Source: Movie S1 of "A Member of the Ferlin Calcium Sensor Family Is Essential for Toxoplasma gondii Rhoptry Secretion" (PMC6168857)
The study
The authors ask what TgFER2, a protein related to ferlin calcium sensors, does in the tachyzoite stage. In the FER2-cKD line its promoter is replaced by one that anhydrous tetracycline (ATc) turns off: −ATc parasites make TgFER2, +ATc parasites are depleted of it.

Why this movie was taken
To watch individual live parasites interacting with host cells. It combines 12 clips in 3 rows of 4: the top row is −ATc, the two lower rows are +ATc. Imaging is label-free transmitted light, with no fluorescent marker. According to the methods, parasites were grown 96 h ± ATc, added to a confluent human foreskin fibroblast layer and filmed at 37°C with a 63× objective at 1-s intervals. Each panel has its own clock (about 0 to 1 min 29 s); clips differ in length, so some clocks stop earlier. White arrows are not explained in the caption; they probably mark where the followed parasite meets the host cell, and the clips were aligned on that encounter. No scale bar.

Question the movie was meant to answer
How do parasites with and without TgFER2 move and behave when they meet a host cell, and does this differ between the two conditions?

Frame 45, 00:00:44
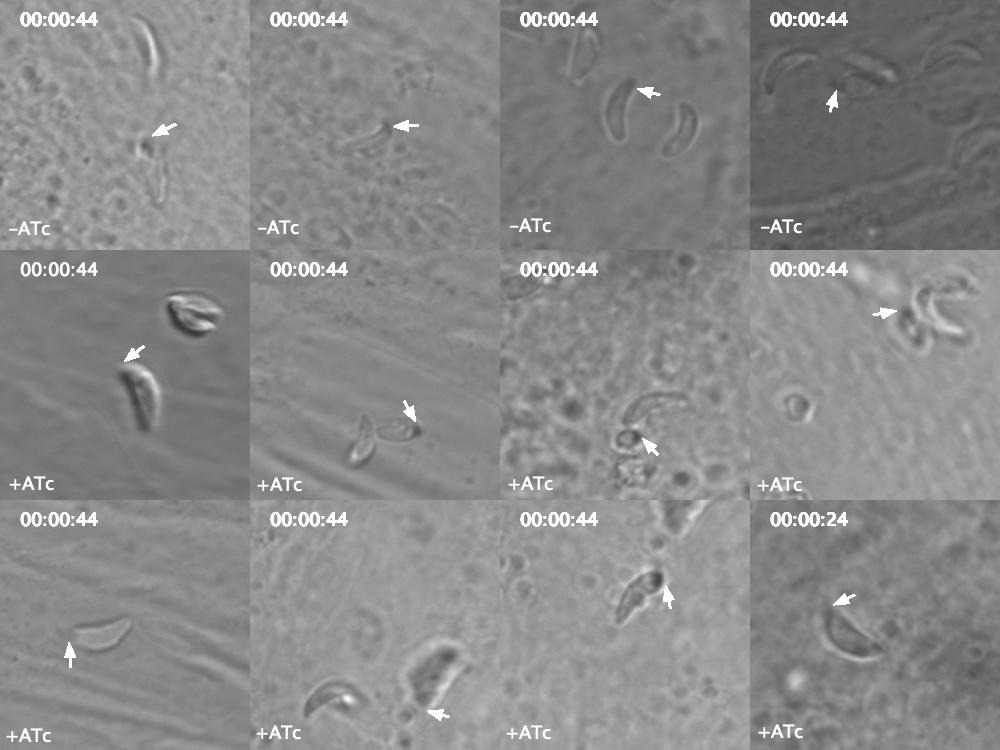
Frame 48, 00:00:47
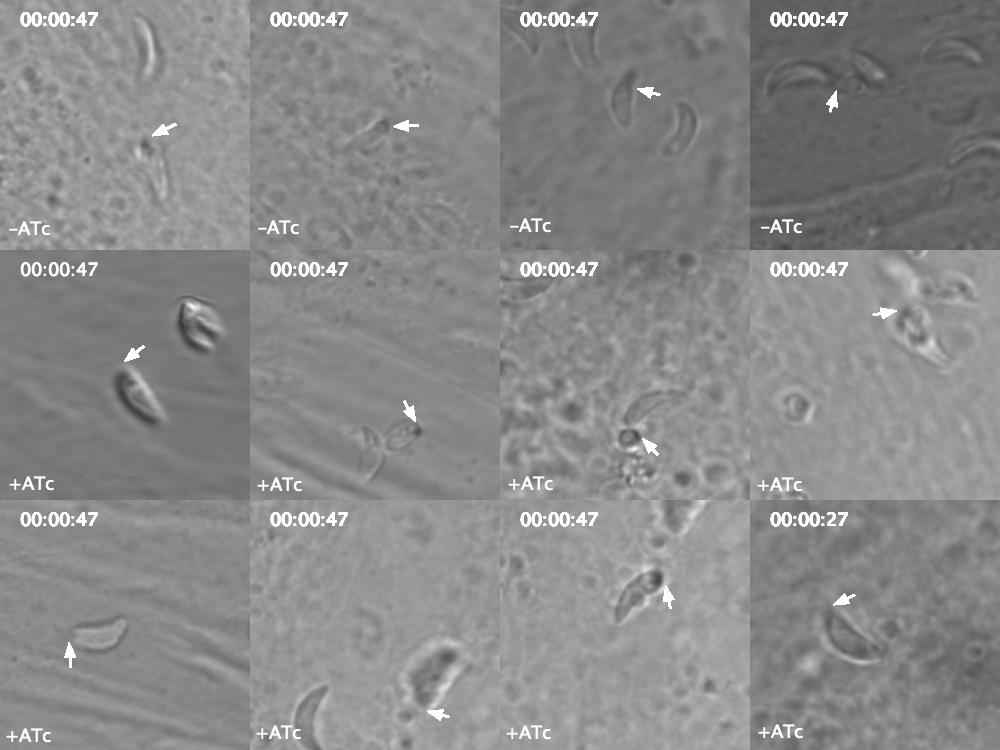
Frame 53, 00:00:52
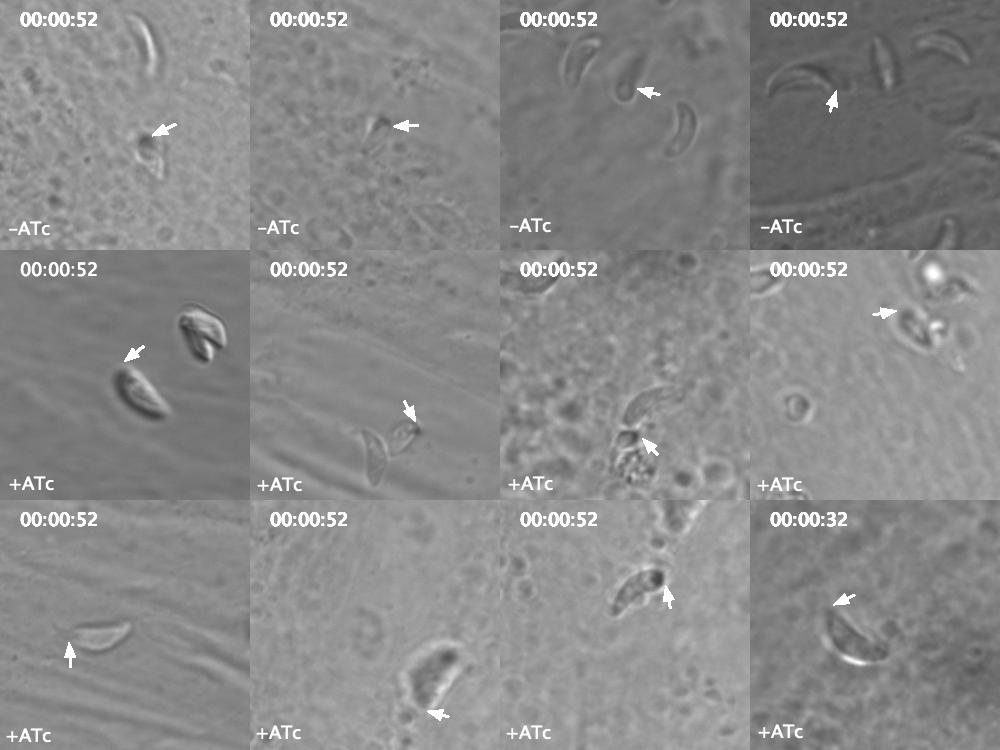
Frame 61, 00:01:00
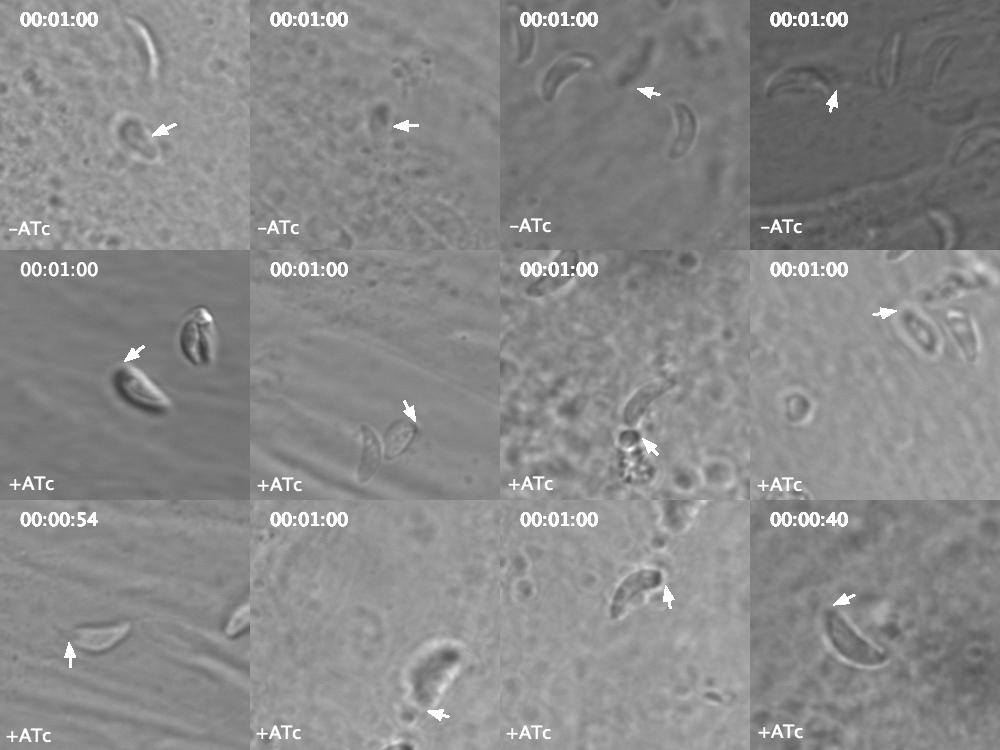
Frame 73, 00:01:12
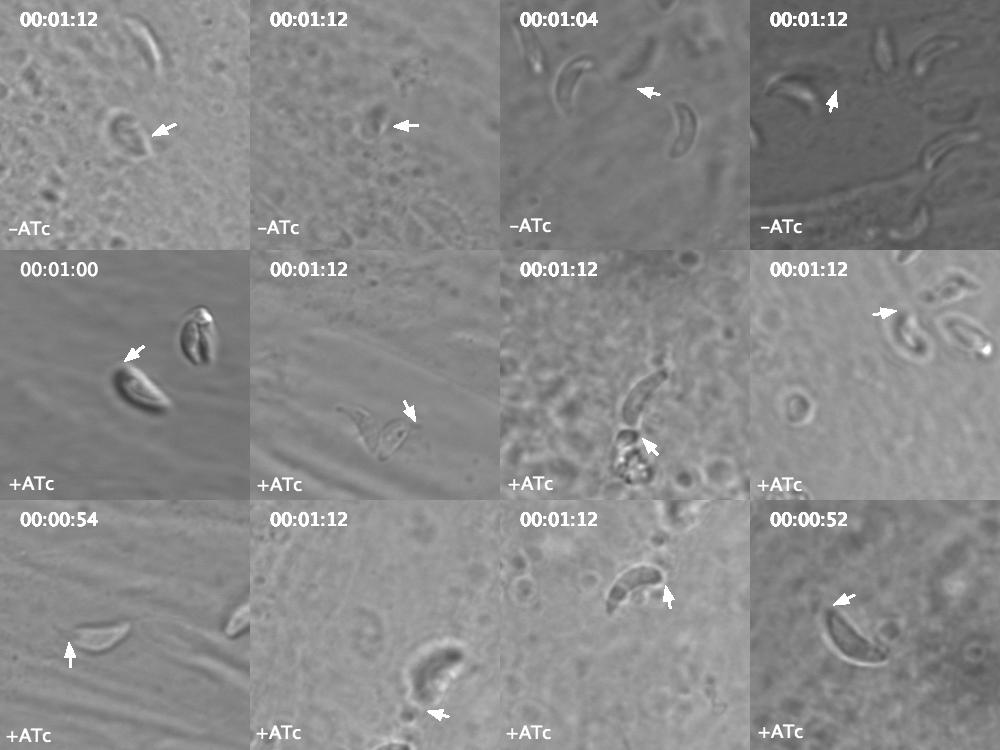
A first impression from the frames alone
A transient dark cap at the tip of depleted parasites suggests an abortive invasion attempt. Seen: a compact dark spot appears at the contact at about 43 s in both +ATc clips. In row 2, column 2 it lasts about 16-20 s, then fades while the tip stays near the mark. In row 3, column 3 it is lost later as the body bends. A similar dark front at a −ATc contact is followed by the body passing inward. Inference: the cap could be an extended conoid, a pressed or dimpled host membrane, or a pre-junction contact that forms without TgFER2 and collapses when nothing is injected. A time-limited cap would imply that the parasite commits to an attempt and then gives up. Tilt or a focus change could also darken a tip.

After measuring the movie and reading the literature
Depleted parasites darken at contact, then let go
In 2 of 8 filmed Toxoplasma parasites lacking the protein TgFER2, the tip turns dark on meeting a host cell and fades over about 20 to 30 seconds without entry; the source paper already shows one of these and reads it as a host-cell dent that reverses.

Two things could not be tested: whether the host membrane is dented (no marker or z-stack), and whether tilt alone explains the darkening (a length test failed). Against a general rule, only 2 of 8 depleted clips clearly show the course.

Toxoplasma enters a cell by gliding up, pressing its tip to the surface, injecting rhoptry proteins to build a junction, and pulling itself through. Parasites depleted of TgFER2 do the first steps but not the last. The reader saw a dark spot at the tip of two of them.

In those two, the spot is real. In row 2, column 2 the contact site was blank (-6 grey levels), fell to -48 at frame 46, stayed below half-depth for 16 s, and was gone at frame 66. In row 3, column 3 it reached about -80, was below half-depth for 19 s, and was at baseline by about frame 75. Neither panel reached these depths in 42 pre-contact frames, though the row 2, column 2 margin is small (-40 once, against -48). Sharpness was flat and drift at most half a pixel. In row 2, column 2 the tip does not simply stay: it creeps back, then withdraws within one frame.

Against a wider claim: one more clip is partial, others stay dark or show little, and in row 3, column 2 the strongest dark end lies away from the arrow. The −ATc parasites in row 1, columns 1 and 2 also darken at contact, so darkening is not special to depletion.

What is seen is a dark tip at contact that fades without entry. A tip pressed into the host surface is the likeliest cause (about 55% that it contributes), but posture changes during the fade and tilt may do it alone (about 40%). Conoid extension is possible and less likely; extrusion is intact after depletion. A breach or junction is untested here, and disfavoured by lost RON4 junctions and by fewer breach signals in the same line (PMC12549874).

The source paper has the result. Fig. 6A prints the row 3, column 3 clip, and its legend says the parasite appears to deform the host, does not invade, disengages, and the deformation reverses by 40 s. Fig. 5 shows normal attachment to fixed cells with lost invasion. Aborted entry with host deformation is also known in a motor mutant (PMC5101828).

What remains new is approximate lifetimes, a second clip and its abrupt release. Similar durations in two clips may be chance. The observation is sound; as a discovery it is minor.

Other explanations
1. Parasite tilt or local defocus alone (about 40%). For: row 3, column 3 mid/rear ROI darkens from -23 to -43 (f45-57) as the tip fades; internal granules change in row 2, column 2 by eye; out-of-plane parasites change brightness strongly; persistent dark end away from the arrow in row 3, column 2. Against: onset at contact in both clips and sharp release. Length test inconclusive. May act together with indentation.

2. Conoid extension as main cause (about 5%). For: extrusion intact in depleted parasites (Fig. S1C). Against: the row 3, column 3 cap is nearly as broad as the body. Untested: conoid state in the movie.

3. Junction-like contact or membrane breach (5% or less). Against: RON4-marked junctions lost (Fig. 7A); far fewer perforation transients in the same line (PMC12549874). Not measurable here.

4. Global focus, drift or splice (under 3%): flat sharpness, sub-pixel drift.

5. Host granule under the tip: supplies up to about half the raw darkness in row 3, column 3 (-41 before contact), but not -80, and not row 2, column 2 (blank site, -6).

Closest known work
Nearest: PMC6168857 (source, opened): same clip and same reading (deformation, disengagement, reversal). Left as new: only approximate lifetimes, a second clip, its one-frame withdrawal, and the 2-of-8 count.

PMC12549874 (opened, passages): same FER2-cKD line, fewer host perforation/calcium transients; discusses conoid pushing on host membrane; passages read report no transient dark tip.

PMC5101828 (opened, passages): MyoA-deficient tachyzoites, about 40% abortive entries with host membrane squeezing the apex, tubes and release; differs in defect and in having a junction in some events.

PMC10690463 (CLAMP), PMC9670195 (CRMP), PMC6731292 (RASP2), PMC2780294 (4-BPB): opened by keyword only; rhoptry-secretion block, no comparable time course in returned passages.

PMC7999867 (opened by passages): review; aborted invasions leave evacuoles.

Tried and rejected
Global focus, drift, splicing: rejected; frozen frames 81-90 in row 3, column 3 excluded. Early crops cut off the contact site and were redone. Body registration at the row 2, column 2 withdrawal gave small, inconsistent shifts, so the withdrawal rests on tip ROI, frame difference and zoom. Projected-length test for tilt failed from merging segments and neighbour pick-up; my earlier remark that the body lengthens is withdrawn as unmeasured. A cap common to all +ATc clips was looked for and not found. A -ATc versus +ATc lifetime comparison was not possible, because the -ATc body moves through the ROI.

